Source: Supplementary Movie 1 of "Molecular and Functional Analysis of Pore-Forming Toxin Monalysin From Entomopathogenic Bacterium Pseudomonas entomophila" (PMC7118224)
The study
The authors purify the toxin Monalysin from its native bacterium, P. entomophila, in its uncleaved pro-form, make the active form with trypsin, and examine toxicity, pore formation and structure, the last with high-speed atomic force microscopy (HS-AFM).

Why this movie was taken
It is the basic view of the uncleaved pro-form in solution. Purified pro-Monalysin, not treated with trypsin, lies on a mica surface in PBS buffer at room temperature and is scanned in tapping mode. There are no cells and no fluorescent marker: the colour scale reports height, 0–15 nm, with brighter meaning higher. Single panel, 100 × 100 nm scanned with 100 × 100 pixels, 250 ms per frame, played at 4 frames/s (real time). The clock at lower right is in seconds, from 0.25 to 14.50 s. Any light blue arrowheads were added by the authors.

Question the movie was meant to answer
What do pro-Monalysin molecules look like on the surface, how are they arranged, and does the arrangement change over time?

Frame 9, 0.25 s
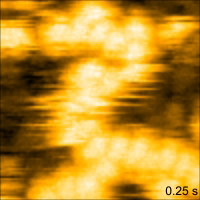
Monalysin is a β-barrel pore-forming toxin that Pseudomonas entomophila uses against the insect gut. The bacterium makes it as an inactive pro-form, and proteolytic cleavage releases the segment that keeps it from inserting into membranes. Earlier structural work found that pro-Monalysin is already oligomeric, with two disk-shaped nonamers stacked into an 18-mer that buries the membrane-spanning segments. Here the uncleaved toxin lies on mica with no membrane or protease, so the movie probes how these particles pack and move before activation, not pore formation.

At the start, the toxin particles have gathered into a branching, connected network with bare mica between its strands. Within it, rounded particles sit side by side about 10 nm apart, clearest in the upper cluster and lower row. Tip broadening limits size estimates, and no central hole is resolved, so one frame cannot tell whether each lobe is an oligomer, its orientation, or a smaller unit.

The particles are not equally settled. Those in the upper cluster and lower row hold still long enough to be outlined, whereas the strand joining them has ragged edges, streaked along the scan lines. Toxin there probably shifts or briefly detaches between successive lines, milliseconds apart, though the tip may push loosely held particles.

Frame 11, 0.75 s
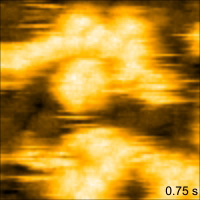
The uncleaved toxin is rearranging its network within half a second, so its particles probably hold together through weak, reversible contacts. The strand joining the upper cluster to the lower row thins and then parts, exposing mica. What remains is a compact group roughly 20–25 nm across, probably several of the 10 nm lobes packed together, beside the upper cluster. Only a few streaks cross the new gap, as if toxin still visits it briefly.

Meanwhile, the upper cluster largely keeps its lobes but joins a neighbouring patch through a continuous arm, and its opposite flank lengthens into a ragged, mobile chain. Particles may slide along the mica or exchange with solution; at 250 ms per frame I cannot trace individual routes, and the tip may help break loose contacts. The lower row was less settled than I suggested, since its separate lobes have blurred and shifted. Without protease or membrane, this is most simply changing association between particles, not activation.

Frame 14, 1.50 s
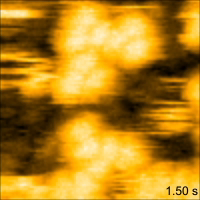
The particles at the network's edges are turning over faster than those packed inside it, as expected if a particle with fewer neighbours is held less firmly. The arm toward the neighbouring patch first withdraws from that patch, still ending in a lobe. Within the next 250 ms it is gone, leaving only streaks and a ragged patch. The mobile chain on the opposite flank briefly lengthens, shortens, then disappears, and that side of the cluster now ends in a smooth, rounded edge.

The compact group stays in place but fuses with the upper cluster, closing the mica gap between them. It now shows about three lobes, roughly 7–10 nm apart, supporting the idea that it contains several packed particles. The group below also resolves into lobes, and fresh streaks near the far flank suggest toxin visiting there.

Packing probably damps motion enough to outline each lobe. Whether the lost particles slid away, desorbed or were swept off by the tip remains unresolved.

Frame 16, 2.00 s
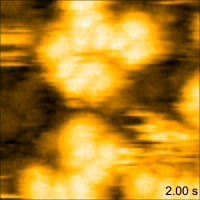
The network is now capturing toxin as well as losing it. The loosely held material beside the compact group moves against the flank it shares with the upper cluster, at first still streaked. Within another 250 ms it is a smooth-edged lobe in the notch between them. A particle there can touch neighbours on two sides, which probably holds it more firmly than a single contact would. This supports the idea that packing damps motion, although fresh streaks just outside show that other toxin stays mobile.

The lower group does the reverse: its outer lobe frays and gives way to streaks. Beside it, toxin gathers briefly into a patch about 20 nm across, then smears out again. The lost lobe may have fed that patch, but its path is not resolved. Near the lower row's opposite end, ragged toxin settles into a rounded lobe.

Gain and loss within the same half second favour reversible association over simple tip erosion, though the tip could still speed up both.

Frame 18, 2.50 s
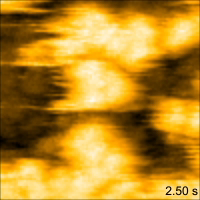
Toxin keeps exchanging at the network's edges, and a smooth outline does not mean a particle has settled for long. The compact group loses roughly one lobe's width, about 10 nm, from one flank, leaving a straight, streaked border. The neighbouring side of the upper cluster also frays into a ragged arm, and that cluster's outermost extension is gone. This weakens my suggestion that touching two sides holds a particle firmly; such contacts probably last only fractions of a second.

Elsewhere toxin gathers. The smeared material beside the lower group condenses into a two-lobed clump within 250 ms, then lies against the patch at the far flank, exposing mica next to the lower group. A rounded lobe also enters the scanned area and reaches the upper cluster. The groups do not move as one: the upper cluster and the lower group shift about 3 nm in opposite directions, while the compact group moves several nanometres away from the upper cluster. Stage drift would carry them all the same way, so the clusters themselves are probably sliding or remodelling on the mica.

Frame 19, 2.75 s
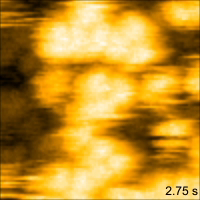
The uncleaved toxin is re-forming contacts as quickly as it broke them. Within 250 ms, the upper cluster's frayed arm gives way to a smooth, lobed edge, and toxin bridges the gap between the compact group and the lower group, restoring a strand across that mica. Such rapid reversal fits weak association better than progressive erosion by the tip.

A new lobe, roughly 15 nm across with streaked margins, now occupies bare mica beside the compact group. Meanwhile the far-flank patch breaks into a small lobe and streaks, so it may have supplied this toxin, though adsorption from solution is equally possible. The lobe that had reached the upper cluster now lies about 9 nm farther along the mica, if it is the same one; that contact was brief. The lower row's outer end also dissolves into streaks.

On the compact group's other flank, a patch sits visibly lower than its neighbours. It could be a smaller assembly or a differently oriented one, or toxin present only intermittently; one frame cannot decide.

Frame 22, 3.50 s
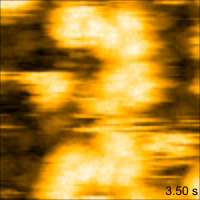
The toxin network is changing which contacts hold it together while much of its material stays on the mica. The strand between the compact and lower groups is still continuous at 3.00 s, shreds into streaks by 3.25 s, and remains a mobile crossing at 3.50 s. Over the same half second, the compact group reconnects with the upper cluster, whose opposite corner loses a lobe and exposes mica.

The compact group's centre moves about 12–14 nm, while nearby lobes of the upper cluster barely shift, so drift cannot explain this. Either the group slid, or it lost particles on one flank and gained others opposite.

The low patch becomes streaked but taller, then a lobe near full height. This argues against a permanently small assembly and fits intermittent occupancy, reorientation or replacement by another particle. Its abrupt edge along one scan line suggests arrival or departure between lines. The new lobe beside the compact group's other flank vanished by 3.00 s, confirming brief residence there.

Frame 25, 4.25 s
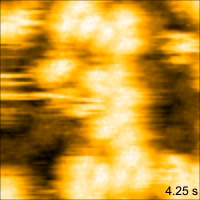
The uncleaved toxin has rebuilt the strand between its compact and lower groups, and this time the contacts last longer. By 3.75 s the streaked crossing is continuous, and it remains so through 4.25 s, when the compact group has become part of a column of lobes running from the upper cluster to the lower group. Lobes in the upper cluster also resolve again, roughly 10–12 nm apart, which suggests repeated contacts between similar units, though without a fixed lattice.

Isolated toxin keeps moving. The lobe beside the compact group is smooth at 3.75 s, streaked and cut short at 4.00 s, then lies about 20 nm away, near the upper cluster, at 4.25 s; it hopped or was replaced. Another lobe on open mica holds its place from 3.75 to 4.00 s, and by 4.25 s only a streaked one lies about 12 nm away. My packing explanation was therefore too strong: mica alone can briefly hold a lobe, although neighbours probably prolong its stay.

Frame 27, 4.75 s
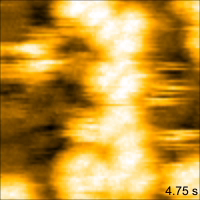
The uncleaved toxin now combines a longer-lived backbone with rapidly exchanging sides. The column from upper cluster to lower group remains continuous through 4.75 s, extending its contacts to about 1 s, while its lobes stay recognisable despite shifts of a few nanometres. Several neighbouring contacts probably hold the column together even if individual ones break.

At 4.50 s, toxin at the column's side joins the lower group, enclosing a low spot in a ring of lobes. By 4.75 s that side is streaked and separated from the lower group again. The ring is roughly 35 nm across and built from several lobes, so its centre is more likely a gap between particles than a toxin pore.

The solitary lobe beside the column becomes taller than wide and streaked, then streaked toxin lies about 10–15 nm farther from the column, consistent with sliding or replacement. On the opposite flank, the clump is replaced by scattered streaks, suggesting brief visits by mobile toxin.

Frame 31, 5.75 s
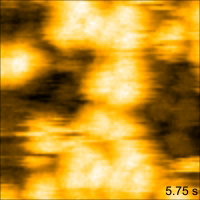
The toxin column shows that even its longest-lived contacts are reversible. It stays continuous through 5.25 s, about 1.5 s in all, though it bends as the compact group shifts. At 5.50 s it parts between the compact and lower groups, leaving streaks at the break, and by 5.75 s a narrower neck of toxin rejoins them. The "backbone" is therefore a temporary chain, probably only as durable as its weakest contact.

The side lobes close around the low spot at 5.25 and 5.50 s, but one border is streaked again by 5.75 s. A boundary that opens and closes fits a gap between particles better than a pore.

Beside the column, streaked toxin condenses into a rounded lobe that persists from 5.00 to 5.75 s, moving only several nanometres. Mica can probably hold toxin longer than I inferred, although neighbours beyond the scan edge could help. Meanwhile mobile toxin appears within 250 ms on bare mica beside the lower group; adsorption and sliding both remain possible.

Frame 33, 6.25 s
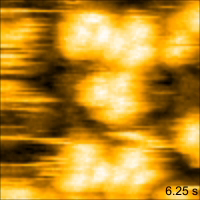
The toxin column comes apart where it had been weakest, while the packed groups at either end survive. By 6.00 s, both the narrow neck and the lobes beneath it are gone, leaving a mica gap about 10 nm wide between the compact and lower groups. By 6.25 s only streaks cross it. The loss also opens the ring around the low spot, leaving a notch in the lower group; this further supports a gap between particles rather than a pore.

The compact group is streaked and smaller at 6.00 s but shows three lobes again at 6.25 s. The upper cluster keeps a recognisable lobe pattern while moving roughly 5–7 nm, whereas the lower group shifts less, so packed particles may move together as a raft.

The solitary lobe breaks into streaks, ending its roughly 0.75 s stay on mica. On the column's opposite side, a smooth lobe appears at the scan edge within 250 ms, probably by sliding in or adsorbing.

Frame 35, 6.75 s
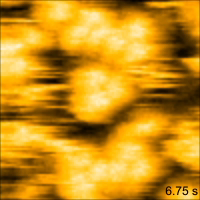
The toxin network is regrowing outward while its packed groups survive, so breakage was not a one-way loss. By 6.50 s, the lower group gains an arm beside the compact group, separated from it by mica at 6.75 s. On its other flank, streaked toxin condenses into a lobe that stays linked to the lower group by a strand. The upper cluster loses its neighbour on one side, but gains a lobe at the opposite corner by 6.75 s, nearly continuous with a patch where streaks have settled into lobes.

The compact group's three lobes keep their roughly 10 nm spacing while their triangle appears to turn clockwise by about 50° in two steps, its centre moving only about 5 nm. The upper cluster's lobes barely shift, excluding drift. The trio probably pivots as a unit on mica, implying that contacts within it outlast those around it, although similar lobes exchanging places could mimic rotation. All groups look lower together, more likely an image-levelling effect than a change in the toxin.

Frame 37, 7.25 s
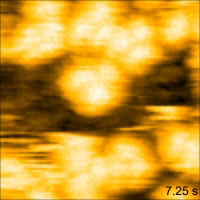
The toxin is consolidating into packed groups beside the upper cluster and clearing mica around the compact group. On one side, scattered streaks give way by 7.25 s to a smooth, three-lobed patch against the upper cluster, with largely bare mica below. On the other, a solitary lobe appears at 7.00 s and stays through 7.25 s. Mobile particles were probably caught by neighbours, though adsorption from solution could add to this.

The compact trio hardly turns by 7.00 s, then appears to swing counterclockwise by roughly 30°, partly reversing its earlier turn. Such back-and-forth motion suggests thermal rocking rather than directed rotation. Its lobes stay about 10–11 nm apart through the swing, which fits three particles rocking as one unit, although similar lobes exchanging places could still mimic it.

The lower group's arm survives 7.00 s but is replaced by mica and streaks at 7.25 s, another loss of a weakly supported edge.

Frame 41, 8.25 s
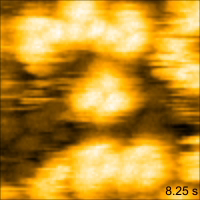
The uncleaved toxin has gathered its upper particles into a larger raft, while the compact trio stays mobile beside it. By 7.75 s the three-lobed patch joins the upper cluster in a continuous arch of lobes, which persists through 8.25 s; many mutual contacts probably stabilise it.

The trio streaks at 7.50 s and looks squarer at 7.75 s, perhaps with an added particle. Three lobes are clear again at 8.00 s, now unevenly spaced at about 9–14 nm, so the trio is flexible rather than rigid. By 8.25 s their triangle looks inverted and has moved about 7 nm relative to the arch, which itself shifts about 4 nm. Similar lobes make the direction of turn ambiguous, a limit on my earlier clockwise and counterclockwise readings too; exchange could also produce this. The return to an even spacing of about 10 nm suggests a preferred, flexible packing.

The lower group sheds its frayed flank by 8.00 s, then regains a ragged lobe there. The solitary lobe lasts until 7.75 s before streaked toxin replaces it, so the edges remain the site of exchange.

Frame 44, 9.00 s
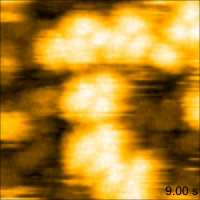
The toxin's upper raft proves no more permanent than the column: the arch loses its arm by 8.50 s, leaving streaks, so I overestimated how firmly many contacts hold it. The cluster then regrows on that flank, first a ragged extension at 8.75 s and a broad lobe by 9.00 s. On the opposite side, streaked toxin condenses into a smooth patch by 8.50 s, reshapes, and leaves a single lobe bridging the cluster to its neighbour.

The compact trio keeps its three lobes, shifting and turning modestly between 8.50 and 8.75 s. Meanwhile the lower group reshapes toward it, and the two meet by 9.00 s, rebuilding a column that had broken.

At the scan edge, a rounded particle holds its place from 8.75 to 9.00 s yet stays lower than its neighbours. Little streaking makes intermittent occupancy less likely here; it may be a smaller or differently oriented assembly, though height alone cannot identify a single nonamer.

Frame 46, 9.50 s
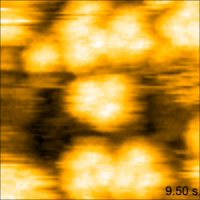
The rebuilt toxin column breaks again, and the lower group closes into a more compact cluster as its contact with the compact trio fails. That contact survives at 9.25 s, when the lower group shows an open, branched chain of lobes. By 9.50 s a gap of about 7 nm separates them; the lobes nearest the trio have pulled back or been replaced, while the trio itself moves only about 4 nm, so drift alone cannot explain it. The trio keeps its orientation throughout, its lobes loosening from about 9 nm apart to about 9–12 nm, again suggesting a flexible unit.

Above, the broad lobe at the upper cluster's flank frays by 9.25 s, then a separate lobe sits nearby; it probably detached, though replacement is possible. The opposite bridging lobe is also lost.

The low particle at the scan edge has moved about 7 nm and become streaked by 9.25 s, still lower than its neighbours, and is gone at 9.50 s, so its earlier steadiness was brief and weakens my case for a distinct smaller assembly. Below it, streaked toxin has become a tall, smoother patch, another gain offsetting losses.

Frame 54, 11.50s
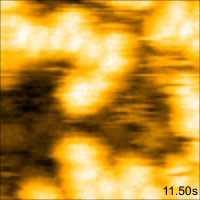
Toxin particles dissociate and re-bind at sites the authors mark with arrowheads, and the compact trio, which I treated as a flexible unit, turns out to be another temporary assembly. The lower group's corner nearest the trio is settled at 9.75 s but dissolves by 10.00 s into streaks reaching toward the trio. The streaks lie at the group's outer corner at 10.25 s, and by 10.50 s its outer flank is smooth, so a particle probably let go, moved around the group and bound again within about half a second. A low ledge on the trio's far side from 10.25 to 10.75 s, about 5 nm above the mica by the end, is probably loosely held toxin and could have come from the same corner.

The upper cluster, a row by 10.00 s, bends an arm toward the trio, which still shows three lobes at 11.00 s. At 11.25 s arm and trio merge into a hook, and streaks cross the mica beside the corner the trio has lost. By 11.50 s only about two lobes remain at the hook's tip, while a rounded lobe projects about 10 nm from the lower group. A particle probably left the trio and re-bound there, although capture from solution or from the dissolving patch alongside is possible. A taller patch also holds at the opposite scan edge, so material is redistributed, not simply lost.

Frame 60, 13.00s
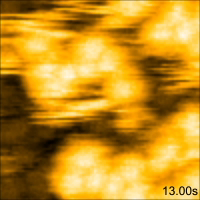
The uncleaved toxin makes and loses another bridge, then its upper cluster remodels into an open ring. The hook sheds its arm toward the scan edge by 12.00 s, while its tip lobe streaks toward the lower group. By 12.25 s that lobe links the two groups. The bridge is broken by 12.50 s, and the lobe, or its replacement, hangs from the upper cluster.

By 12.75 s this material forms a second arm opposite a fraying one. Streaked toxin spans their ends at 13.00 s, enclosing a low spot. With several lobes and a border still in motion, the ring, about 50 nm across, is again more likely a gap between particles than a pore.

The lower group has meanwhile become a compact cluster and, by 13.00 s, joins the taller edge patch in a continuous strand. A lobed group beyond the ring barely changes throughout, so stability varies locally; unseen neighbours past the scan edge may help hold it.

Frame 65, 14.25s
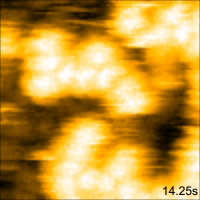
The uncleaved toxin opens its ring and settles into a steadier arch, while a mobile particle is probably captured by the lower group. The streaked crossing has gone by 13.25 s, leaving mica between two arms, so the ring enclosed a gap between particles rather than a pore. The arch then keeps its shape through 14.25 s, with lobes about 8–11 nm apart, although one arm shortens by roughly 10 nm.

Streaked toxin appears between the arms at 13.50 s, lies nearer the lower group at 13.75 s and borders it at 14.00 s. By 14.25 s that group has a smooth new projection, about one lobe long. This sequence suggests stepwise movement and capture, though separate particles could mimic it.

The edge patch swaps partners: at 13.25 s its strand to the lower group has broken and it touches the arch's longer arm instead, but by 13.50 s mica separates them. The rounded remnant lasts until 14.00 s, then disappears. The lobed group beyond the arch gains neighbours by 14.25 s, so its earlier stability was also temporary.

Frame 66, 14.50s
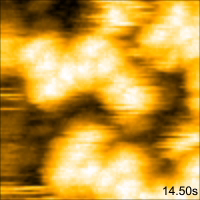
The uncleaved toxin is still exchanging and reshaping as the movie ends, so the "steadier arch" I described was only a brief lull. One arm appears to pivot by about 30°: its middle lobe barely moves, while its end lobes shift roughly 4–8 nm in opposite directions. This excludes drift alone and suggests flexible contacts, although exchange between similar lobes could mimic it. The other arm's tip frays, above a faint low ledge that may be briefly visiting toxin.

The group beyond the arch has already shed a neighbour. A lobe at its side is now streaked and lies about 7 nm farther away, next to the arch, leaving a compact trio; it probably detached, or was replaced. The lower group keeps its captured material but draws it in, partly filling its notch.

Across 14.5 s, pro-Monalysin forms clusters without a lasting lattice, their contacts repeatedly breaking and re-forming, and nothing here demonstrates activation or pore formation.

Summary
Monalysin is stored as an inactive pro-form that proteolysis activates. Earlier structural work found this pro-form to be an 18-mer of two stacked nonamers, and light scattering of Monalysin gave about 18 subunits and a diameter near 15 nm [PMC3182943]. Here, without protease or membrane, the toxin adsorbs to mica and clusters through contacts that repeatedly break and re-form. At 0.25 s, lobes about 10 nm apart form a branched network, whose connecting strand breaks by 0.75 s and is restored at 2.75 s. A column of lobes lasts from about 3.75 to 5.25 s, then fails by 6.00–6.25 s. A compact trio shifts and changes orientation from 6.25 s. The column is rebuilt at 9.00 s and breaks by 9.50 s. Two dissociation and re-binding events, marked by the authors, follow at 9.75–10.50 s and 11.00–11.50 s; in the second the trio loses a lobe and merges into a hook. The upper cluster encloses a low spot at 13.00 s, reopens by 13.25 s, and remains as an arch at 14.50 s. Toxin covers 50–67% of the area throughout, without a trend, so exchange and rearrangement balance loss. Crowded interiors usually look better resolved than edges, probably because neighbours restrain motion, but no group proved permanent. Sliding, exchange with solution and tip pushing probably all contribute, in unknown proportions.

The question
The movie answers this mostly. Pro-Monalysin appears as rounded lobes, typically 9–11 nm apart and about 11 nm above the mica, without a resolved central hole (0.25, 6.25 and 9.00 s). Each lobe is most simply one whole oligomer: in the authors' close-up of the pro-form in low-salt buffer, separate particles of similar height, about 12 nm, show a central pit, whereas trypsin-activated toxin stands only about 4–4.5 nm high. Those low-salt particles lie 13–14 nm apart when touching, somewhat more than here, so exact orientation and packing stay unclear. The arrangement is irregular: clusters, chains, arches and occasional separate lobes, with no lasting lattice. That the arrangement changes is clear: the same area holds a connected network at 0.25 s, separated groups at 6.25 s, a rebuilt column at 9.00 s and an arch above a separate cluster at 14.50 s. The route of each particle is not resolved at 250 ms per frame. Nothing here tests activation or pore formation.

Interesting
First, three-lobed groups recur (6.25 and 9.00 s, with another at 14.50 s). They are probably a preferred packing of three separate oligomers, because a trio is nearly 30 nm wide, about twice a single particle, and it later loses a lobe. I am moderately sure. Smaller, faster scans in this buffer, resolving a pit in each lobe, could decide.

Second, some material sits lower than its neighbours: 7–9 nm above mica at 2.75 and 9.00 s, and ledges of about 5 nm at 10.75 and 14.50 s. The ledges are close to the height of the cleaved toxin and could be single nonamers; the taller patches could be differently oriented or briefly present particles. My confidence is low, since each was short-lived and a moving particle can read low. Height distributions, with mass photometry of the same sample, would help.

Third, edges gain and lose lobes within 250–500 ms, suggesting weak lateral contacts. I am confident of the turnover, less so that it is thermal. In the authors' force series, a denser pro-Monalysin layer stays intact for about a minute under gentle tapping but is largely cleared under strong tapping, and in another system even gentle scanning can break strong non-covalent bonds [PMC7496922]. Repeating this sparse sample at several forces and scan rates would test the tip's role; changing salt would test electrostatics; washing out free toxin would test exchange with solution.

